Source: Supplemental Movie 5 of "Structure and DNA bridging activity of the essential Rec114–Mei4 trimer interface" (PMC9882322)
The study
Rec114 and Mei4 are needed to make the DNA breaks that start meiotic recombination. The authors study the structure of a minimal trimer (the C-terminus of Rec114 with the N-terminus of Mei4) and how it interacts with DNA, using purified components and no cells.

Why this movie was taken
It is one of the single-molecule experiments combining optical traps with scanning confocal imaging. A 4.89-µm streptavidin-coated bead carries lambda DNA attached to that bead only, stretched out by buffer flow, in a channel with 20 nM of the trimer. The protein is partly labelled with the dye LD650; the imaging buffer normally contains SYTOX Orange, a DNA stain. There is one panel with one colour, yellow; the text does not say which dye yellow shows. The bead is the large round object at the top. The printed clock runs from 00:00 to 01:24 (apparently min:s), over 15 frames. Scale bar 2 µm.

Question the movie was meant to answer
Does the protein associate with DNA held at only one bead, and if so where, and do the signal and the DNA change over time?

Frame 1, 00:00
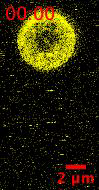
The system is a purified protein-DNA reaction. Lambda DNA (48.5 kb, about 16 µm at full length) is anchored at one end to a streptavidin bead, and its other end is free to recoil, bend and fold back, with only flow drag to extend it. Each trimer, known to contain two Rec114 C-terminal chains and one Mei4 N-terminal chain, can meet the DNA from the 20 nM pool in solution. In yeast, Rec114 and Mei4 help assemble the machinery through which Spo11 breaks DNA; here, without Spo11, the test is where the trimer associates with DNA and whether it gathers or reshapes it.

At 00:00 the bead's surface carries nearly all the signal, as a bright shell around a dimmer centre. The dye is very probably LD650 on the trimer: in the study's two-channel movies the same signal accumulates over stained DNA that is shown separately as a continuous line. The shell is then trimer adsorbed to the bead or bound to DNA near the anchor, perhaps with some fluorescence of the bead itself. The DNA is not displayed here, so its presence and extension cannot be read directly. No lasting protein cluster lies beyond the bead. A few brief streaks, each confined to about one scan line and some roughly beneath the bead's midline, are probably single labelled molecules passing through or binding briefly, or a moving tether crossing the focus, so binding along the DNA is not yet shown.

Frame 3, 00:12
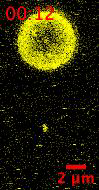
The trimer has probably begun to gather at one place on the tethered DNA. A small focus, absent at 00:00, appears faintly by 00:06 and is brighter and more compact at 00:12, about 5 to 6 µm beyond the bead's edge and nearly in line with its centre. It spans several scan lines and returns to almost the same position, unlike the earlier brief streaks. A free aggregate should diffuse or wash away in flow, so something is probably holding it, most simply the DNA, which is not displayed.

Several labelled trimers may be joining one cluster, perhaps drawing in nearby DNA. The focus could mark an internal site or a free end shortened by compaction. In other singly tethered lambda DNA in flow, tension is highest at the anchor and falls to zero at the free end, where bridging proteins compact DNA most readily [PMC7373190], so the free end is a plausible place to start. A cluster already present but moving into focus would look similar.

The bead's shell also brightens somewhat, consistent with more trimer collecting on the bead or on DNA near its surface, though a small focus shift could contribute.

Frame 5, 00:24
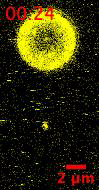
The cluster has gained trimer and stays held on what is probably the tethered DNA, while the bead keeps collecting signal. The focus persists through 00:18 and 00:24, still nearly in line with the bead's centre, which strengthens the case for a tethered cluster over a passing aggregate. Its total signal rises by about a third at 00:18 and is kept, or slightly exceeded, at 00:24, about twice the level at first appearance. That fits recruitment of labelled trimer to a site that retains it.

The focus moves about 0.2 to 0.3 µm closer to the bead over two successive steps. The trimer could be starting to draw DNA into the cluster and shorten the tether, but thermal motion of flow-stretched DNA could also do this.

The bead's shell brightens again with little change in outline, which favours continued build-up of trimer on its surface over a focus shift. Several one-line streaks lie between bead and focus at 00:24; these may be brief encounters with the DNA, but similar streaks occur elsewhere.

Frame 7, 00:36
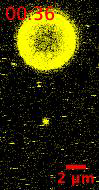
The tether is probably shortening as the trimer cluster draws in DNA. The focus moves toward the bead by about 0.2 µm in each 6 s step, through 00:30 to 00:36, and now lies about 5 µm from the bead's edge. With the earlier steps, this makes a repeated one-way movement against the flow while the bead stays put, so thermal motion alone becomes less likely. Weakening flow, which would let the DNA recoil, remains possible.

The cluster is brightest so far at 00:30, then falls back at 00:36 to only slightly above its level at 00:24. A little more labelled trimer may have joined, but the change is close to the scatter between scans, so the clearer event in this interval is movement.

A weak patch about 1 µm from the bead at 00:30 and a small multi-line spot slightly farther out at 00:36 may be a second cluster forming on a mobile stretch of DNA near the anchor, but the shift between them leaves separate brief encounters possible.

The bead's shell keeps brightening, suggesting continued build-up there.

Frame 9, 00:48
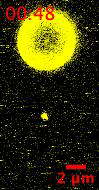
The trimer cluster is probably still reeling in DNA and gaining material as it does so. The focus moves about another 0.5 µm toward the stationary bead, in steps of roughly 0.4 and 0.2 µm, and now sits about 4.5 µm from the bead's edge. If the tether were fully stretched, that shortening would equal about 1.5 kb of DNA, and more if it is slack.

The focus changes little in brightness at 00:42 but is clearly brighter and denser at 00:48, consistent with more labelled trimer joining. A growing cluster should feel more flow drag, so its movement upstream fits trimers bridging and folding DNA, although weakening flow is not excluded.

The spot near the anchor is gone at 00:42 and 00:48, so it was probably a brief encounter, not a second cluster. One site dominates. The bead's dim centre keeps filling in, suggesting continued build-up on its surface.

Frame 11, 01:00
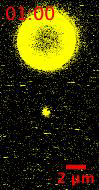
The cluster is probably still shortening the tether at an almost constant pace while it takes on trimer. The focus moves about 0.2 µm toward the stationary bead in each 6 s step, leaving it roughly 4.1 µm from the bead's edge. Steady movement without large jumps fits many small bridging events, with trimers on the cluster's surface capturing neighbouring DNA, better than the sudden closing of one large loop. A gradual fall in flow could look similar.

At 00:54 the focus is ragged from line to line, suggesting that it jitters on a flexible tether during the scan. By 01:00 it is rounder and broader than at 00:48, with nearly half as much signal again in total. Motion or defocus alone would spread the same signal, so the cluster has probably gained labelled trimer.

No second lasting focus forms between cluster and bead. Flow tension may keep that DNA too straight for easy bridging, while an existing cluster captures new trimer more readily. The bead's dim centre still fills in slowly; its shell is at the top of the display range, so build-up there can no longer be judged.

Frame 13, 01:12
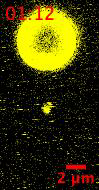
The cluster is probably still drawing in DNA, at a pace that cannot be told apart from before. The main body of the focus moves about 0.15 to 0.2 µm toward the stationary bead in each 6 s step and now lies about 3.7 µm from the bead's edge. If the tether is resisting more as it shortens, that is not yet measurable.

The focus is slightly dimmer at 01:06 than at 01:00, so trimer gain is not continuous. At 01:12 it is larger and lopsided, with an extension on its bead-facing side. Labelled trimers, or a small DNA-bound group of them, may be joining where incoming DNA meets the cluster. However, a single cluster swinging sideways on its tether between scan lines would look similar, so growth here needs a second frame to support it.

The bead's saturated shell cannot report further change, but its dim centre continues to fill in, so trimer is probably still collecting there. No lasting focus appears elsewhere: one site still dominates.

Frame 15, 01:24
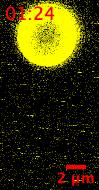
The cluster held until 01:18, then vanished in a single 6 s step as the bead itself moved. At 01:18 the focus was compact and round, only about 0.1 µm nearer the bead; one short step is within the scatter, so a stall in compaction is not shown. Its signal was about the same as at 01:00, so net recruitment may have levelled off, though the brightest part is close to the display limit. The lopsided extension at 01:12 did not persist and was more likely the cluster swinging on its tether than growth.

At 01:24 the bead sits about 0.4 to 0.5 µm farther upstream, if flow runs from bead toward the cluster, and no focus remains. A stop or change in flow is a likely cause: the bead would relax in its trap, while the DNA recoiled and carried the cluster out of focus or into the bead's glare. Tether breakage, detachment or repositioning of the trap is also possible. Gradual dissolution is unlikely, since the focus did not fade first.

If flow displaced the bead, its position also reports flow before this. It had crept upstream by only about 0.1 µm while the focus travelled about 2 µm. That argues against a large fall in flow and favours DNA compaction, but a modest weakening could have contributed.

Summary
Purified trimer in solution meets lambda DNA that is anchored to one bead and stretched only by flow. Each trimer can bind or leave the DNA, and trimers that bridge segments could gather protein and DNA into one cluster. At 00:00 the bead's shell carries signal, but no lasting focus lies beyond it. A faint focus appears by 00:06 and is compact at 00:12, about 5.6 µm from the bead's edge. From about 00:18 it moves steadily toward the bead, brightening unevenly. It is about 5.4 µm away at 00:24, 4.5 at 00:48, 4.1 at 01:00 and 3.6 at 01:18. Its signal rises more than threefold by 01:00 and shows no lasting gain after that. The cluster is probably condensing the tether, while the bead collects signal for most of the movie. At 01:24 the focus is gone and the bead has shifted 0.4 to 0.5 µm. That loss suggests a change in flow, trap position or tether rather than gradual dissolution. The DNA itself is never seen.

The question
The movie answers partly. One focus, held in line with the bead from 00:06 to 01:18, strongly suggests that trimer associates with DNA tethered at one end, at a single dominant site rather than evenly along it. The dye is very probably LD650 on the trimer, since in the study's two-channel movies this signal gathers on stained DNA that is shown separately. Growth of the focus therefore probably reports recruited trimer. Its faint start and growth over about a minute differ from a companion movie, where a bright body lands on DNA in one step. The approach of about 2 µm suggests that the DNA shortens. But the tether is not displayed, so the focus could be at an internal site or at the compacted free end. No trimer-free control is shown, and falling flow is not fully excluded: the bead crept upstream by about 0.1 µm before its final jump. The last frame does not show whether the cluster survives.

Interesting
1. The focus first appears at roughly one third of lambda's full length. It may be a free end already compacted, since tension in singly tethered DNA falls to zero there and bridging proteins compact that end most readily [PMC7373190], or an internal nucleation site. I am unsure which. Labelling the free end, reversing the DNA's orientation and imaging stain and trimer separately would tell.

2. Shortening averages about 0.03 µm/s, equal to roughly 100 bp/s if the DNA is fully stretched. It is slower before 00:24 and fastest around 00:36 to 00:54; late slowing is not established. Archaeal chromatin proteins that bend and bridge DNA began shortening singly tethered lambda DNA at 0.13 to 7 µm/s [PMC7373190], so this process is slow, perhaps because trimer recruitment limits it. Varying flow and trimer concentration, or holding the DNA at fixed force, would test this.

3. One focus dominates, and a spot near the anchor at 00:36 does not last. Growth may be easier than nucleation, or tension near the anchor may suppress new clusters. In simulations of protein-DNA co-condensation, uniform DNA ends with a single condensate, while uneven sequence can support several [PMC12725741]. This is tentative from one molecule. Counting foci across many tethers at different trimer concentrations and flow rates would separate these.

